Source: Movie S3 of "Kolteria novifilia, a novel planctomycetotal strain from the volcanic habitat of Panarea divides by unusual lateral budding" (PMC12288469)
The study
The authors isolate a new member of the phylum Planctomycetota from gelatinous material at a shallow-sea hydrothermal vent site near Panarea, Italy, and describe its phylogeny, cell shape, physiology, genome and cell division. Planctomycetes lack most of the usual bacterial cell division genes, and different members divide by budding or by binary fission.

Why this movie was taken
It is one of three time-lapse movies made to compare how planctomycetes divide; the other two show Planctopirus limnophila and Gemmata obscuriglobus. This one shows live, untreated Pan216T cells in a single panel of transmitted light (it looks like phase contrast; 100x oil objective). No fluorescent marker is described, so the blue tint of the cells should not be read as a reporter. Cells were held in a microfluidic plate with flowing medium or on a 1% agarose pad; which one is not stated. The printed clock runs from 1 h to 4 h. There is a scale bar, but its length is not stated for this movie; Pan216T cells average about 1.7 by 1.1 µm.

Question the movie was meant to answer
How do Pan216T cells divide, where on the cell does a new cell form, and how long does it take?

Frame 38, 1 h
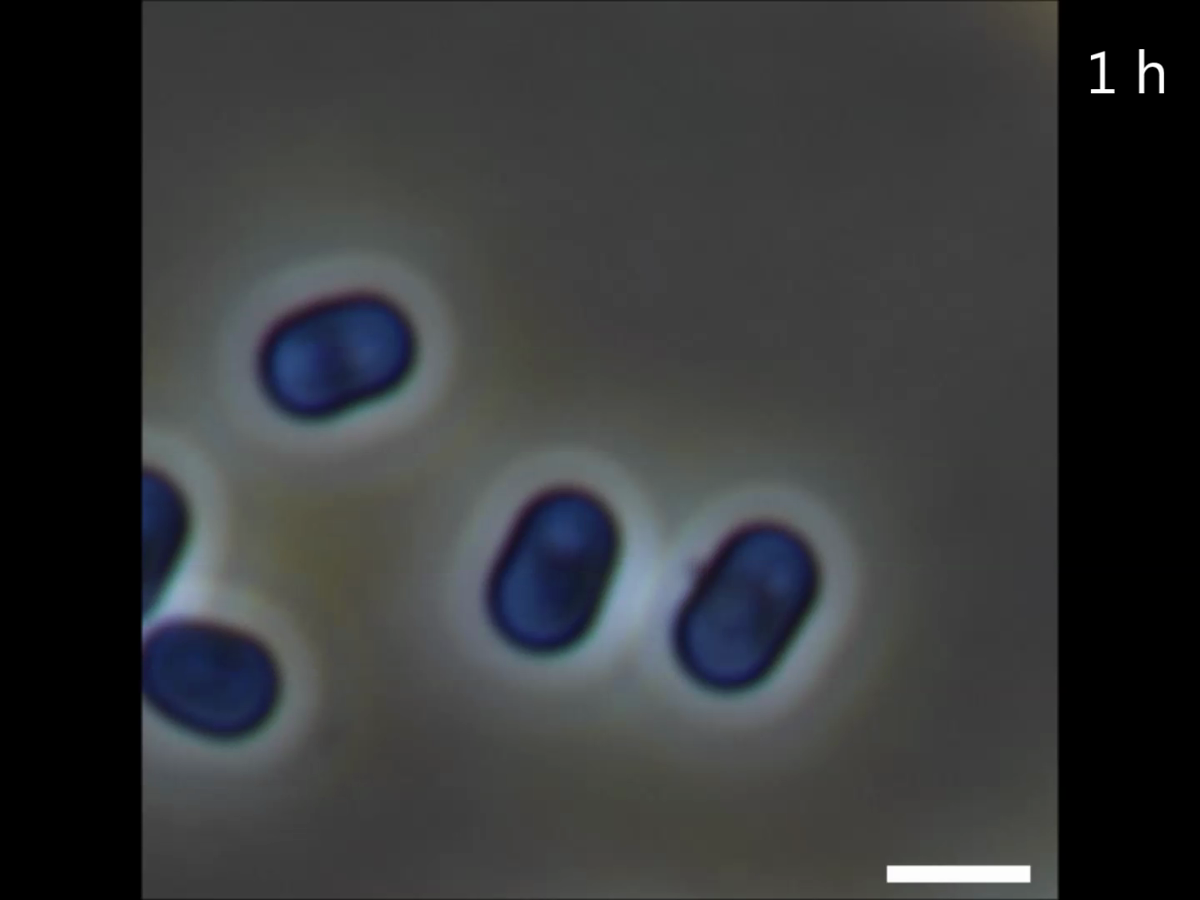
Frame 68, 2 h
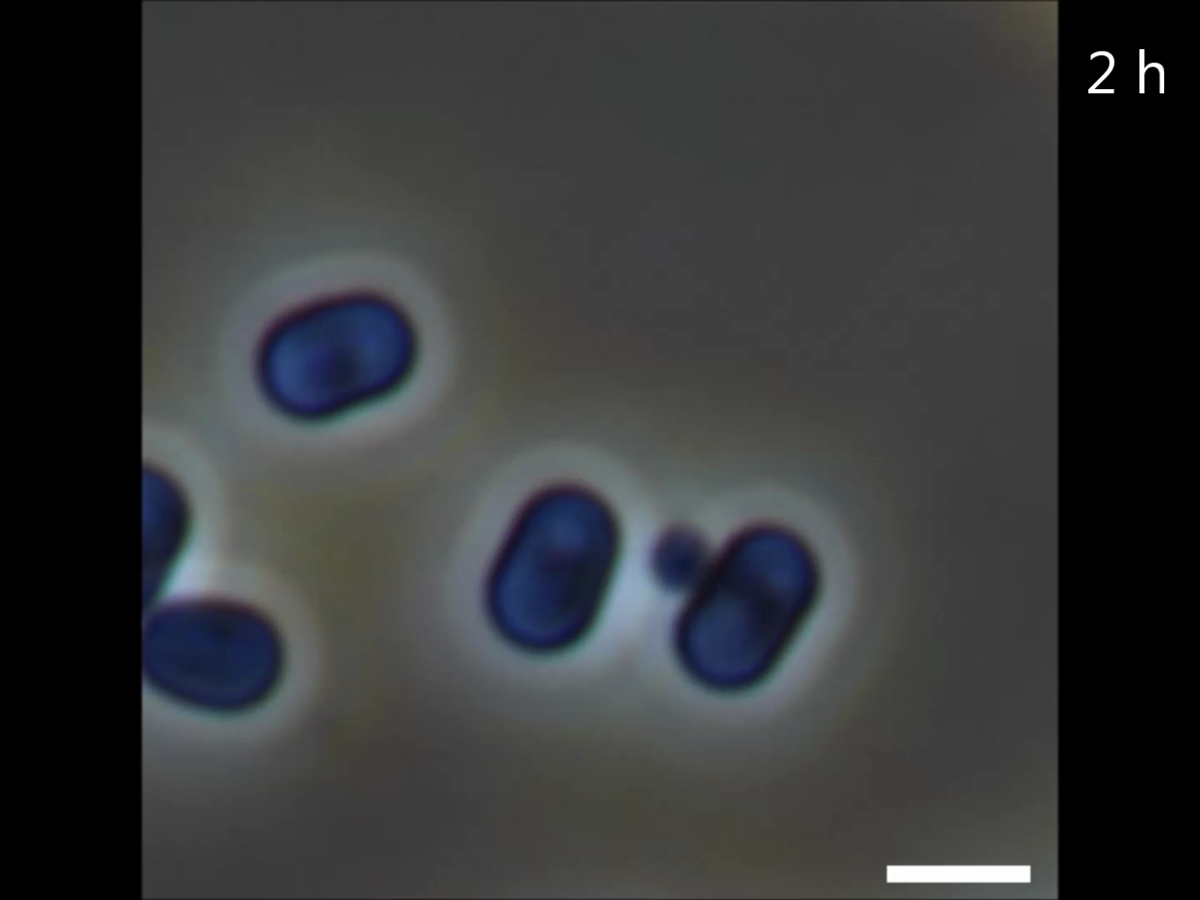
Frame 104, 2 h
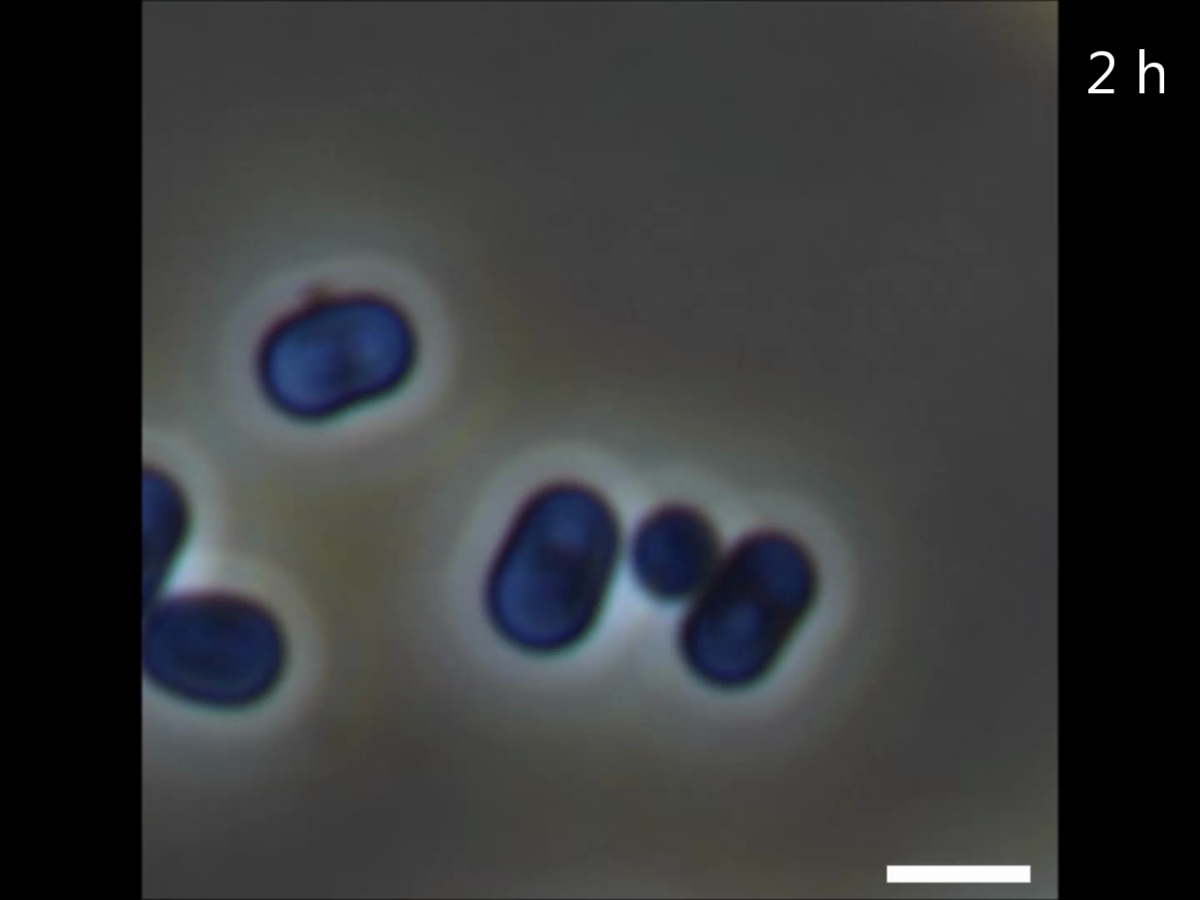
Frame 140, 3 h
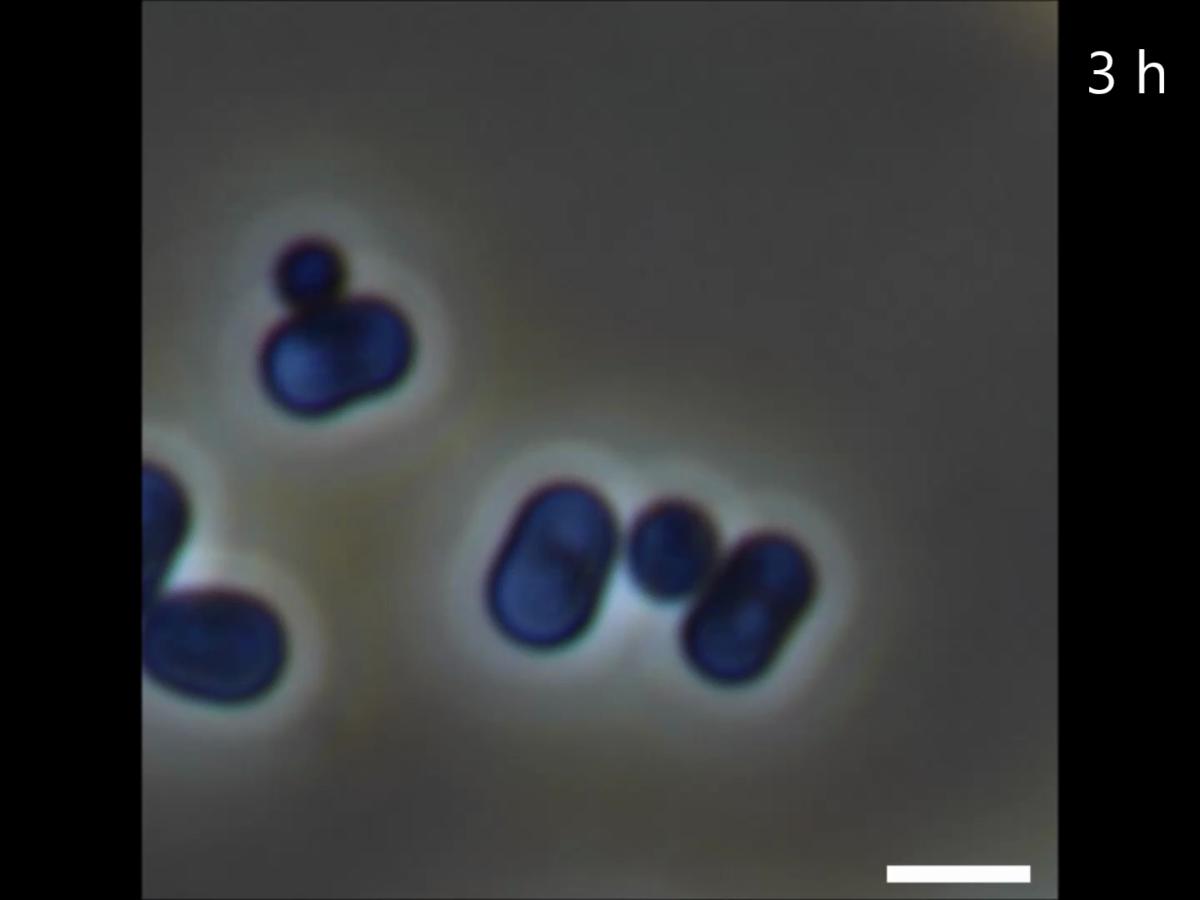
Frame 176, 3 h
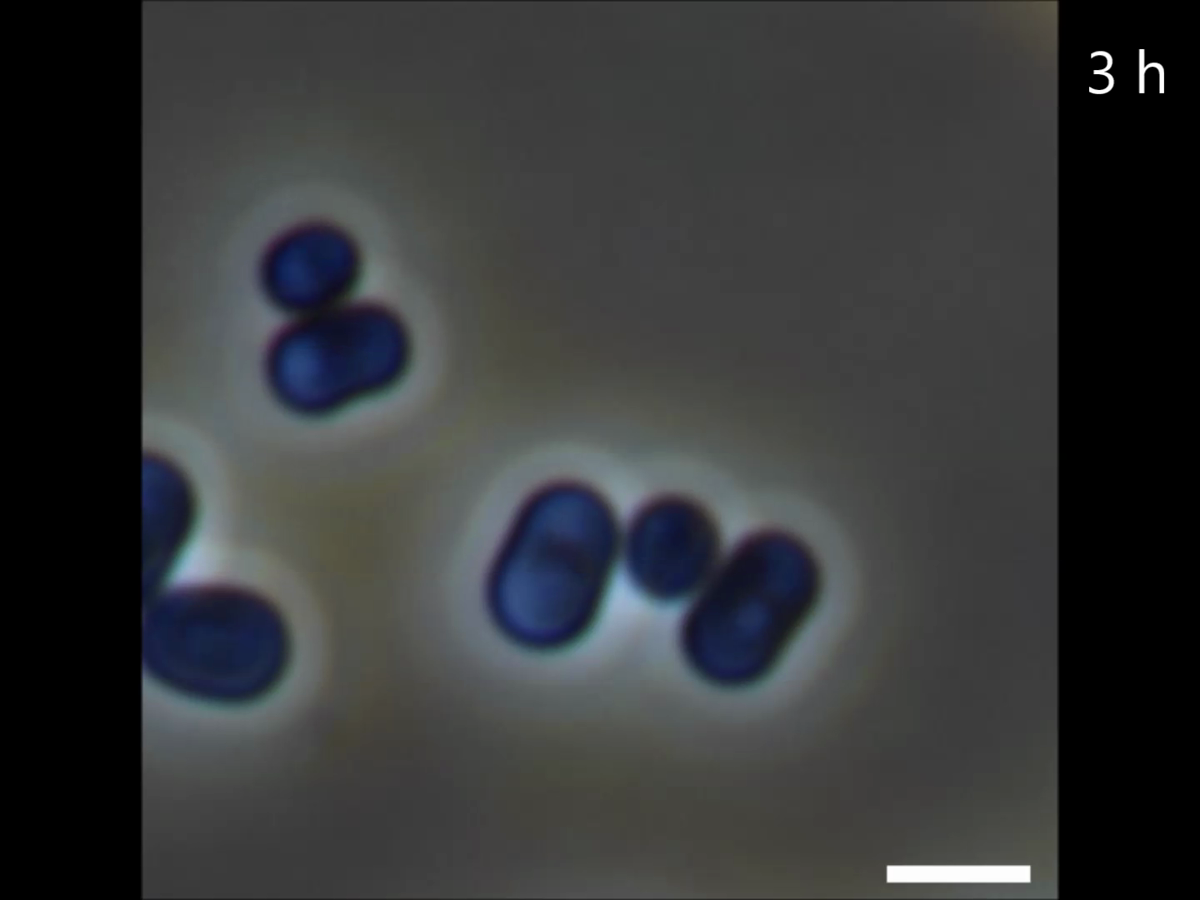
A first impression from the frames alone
Daughter cells bud from the flank at mid-cell, at right angles to the mother's long axis. Two separate mothers each push out a daughter from the side wall within a few percent of mid-length, while both poles stay smooth. Known budding planctomycetes mostly bud at or near a pole, and fission uses mid-cell but splits the whole cell. This strain seems to combine a fission-like position with a budding-like mode of growth. A mid-cell positioning cue may therefore be read at one point on the circumference instead of as a ring, without FtsZ. Only two events are visible, but they agree in place, timing and course.

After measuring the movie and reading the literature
Daughter cells bud from the mother's mid-side
In both of the two cells seen to bud in this movie, the new cell grows out of the side wall at the middle of the rod, at right angles to its length, and this is what the authors themselves report as lateral budding.

What cannot be decided comes first: the movie cannot tell whether the division site is marked at one point or by a ring. No wall label or division protein is imaged, and there are only two events.

What is seen is clear. Three rods lie fully in view; two make a visible bud, and in both (2 of 2) the daughter comes from the side wall near mid-length while the poles stay smooth. The bud centres lie 2.4-4.2% of cell length from the middle in the outlying rod of the pair and under 1% in the isolated rod, at 85-90 degrees to the long axis. The very first outline bumps, one image earlier, peak at about 5% and 2-3%. Frames before that are empty. In P. limnophila the same kind of measurement gave polar buds in 4 of 4 mothers, so it can recognise the usual pattern. The single Gemmata mother is spherical and cannot be scored. No second Pan216T movie exists.

The finding is the headline of the source paper. Title, Results and Discussion describe lateral budding from midcell, perpendicular to the long axis, without involvement of the poles, and cite this movie. Figs 5C, 4F and S3E show it, and a related mode in 'Candidatus Laterigemmans baculatus' is cited there. The nearest paper opened is therefore the source itself, and what I add is two sets of numbers.

The reader's mechanism, a mid-cell cue read at one point of the circumference, is inference. The opposite flank shows no indentation before the bud in either cell, and an artificial 1-pixel dip would have been noticed. This mildly favours a local event and does not show the early loss of mid-cell circumference that the paper describes. Several results weigh against making more of it. The opposite flank of one mother flattens by about 0.3 pixel as its bud emerges. A later dip of similar depth to the isolated rod's also arises in the rod that never buds, so only one of two mothers shows a change beyond drift. Fig S3E shows a furrow-like line across a budded mother. One of two mothers already bulged on the side that later budded, which might bias the site.

I conclude that the observation is confirmed in two of two events and already published from this movie; the point-versus-ring idea remains untested. Interest as a new finding is low. Wall labelling and bud positions from many cells would settle it.

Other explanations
(1) A neighbouring or swimming cell settling on the flank: rejected, 0.01; the bump begins at about 1 px on the outline and enlarges in place in 2 of 2 events. (2) A polar bud of a tilted cell seen in projection: rejected, 0.01; both mothers lie as elongated rods, axis ratio about 1.4-1.55. (3) Bleb or debris: 0.01; it reaches cell size and contrast, and SEM shows the same form. (4) A mid-cell ring forms first and a bud opens at one point of it: not excluded, about 0.4; untestable in transmitted light. No pre-bud dip was measured, but the paper's text and Fig S3E fit it. (5) The site follows a pre-existing curved flank: undecided. A's budding flank bulged about 2.3 px from the start; B's bulged only about 0.7 px, like the same-side flank of the rod that made no bud: 1 of 2 cells, so no rule.

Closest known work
Nearest, opened: PMC12288469 (the source). Same strain, same movie, same finding; the only additions here are numerical positions for 2 buds and the outline measurement before budding. 'Candidatus Laterigemmans baculatus' (two lost strains with a related mode) is known only through the source's discussion, ref. 72; two searches did not find it and it was not opened. PMC5147048 (opened, passages): review of division in this superphylum; no lateral budding in the passages found. PMC4978491 (opened, passages): Chlamydia trachomatis, also FtsZ-less, divides by asymmetric expansion but from a pole. PMC6952346 (not opened; abstract opening): division genes non-essential in budding P. limnophila.

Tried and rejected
Rejected on checking: my earlier reading that a far-side dip appears specifically after budding. A's later value (0.74 +/- 0.16 px, frames 125-200) is matched by the rod that never budded (0.67 +/- 0.24 px after frame 200), so A's dip is within drift. Only B's total change (about 1.7 px, from -0.71 to 0.97) exceeds that rod's change of about 0.7 px: 1 of 2. Also discarded: the first bud detector, which crashed; the first outline profile, with false 30 px values from the bright interior; bud-side values after emergence, contaminated by the bud; the clock-change detector, which found nothing although the clock changes. No sizes in micrometres, since the scale bar is not defined for this movie.

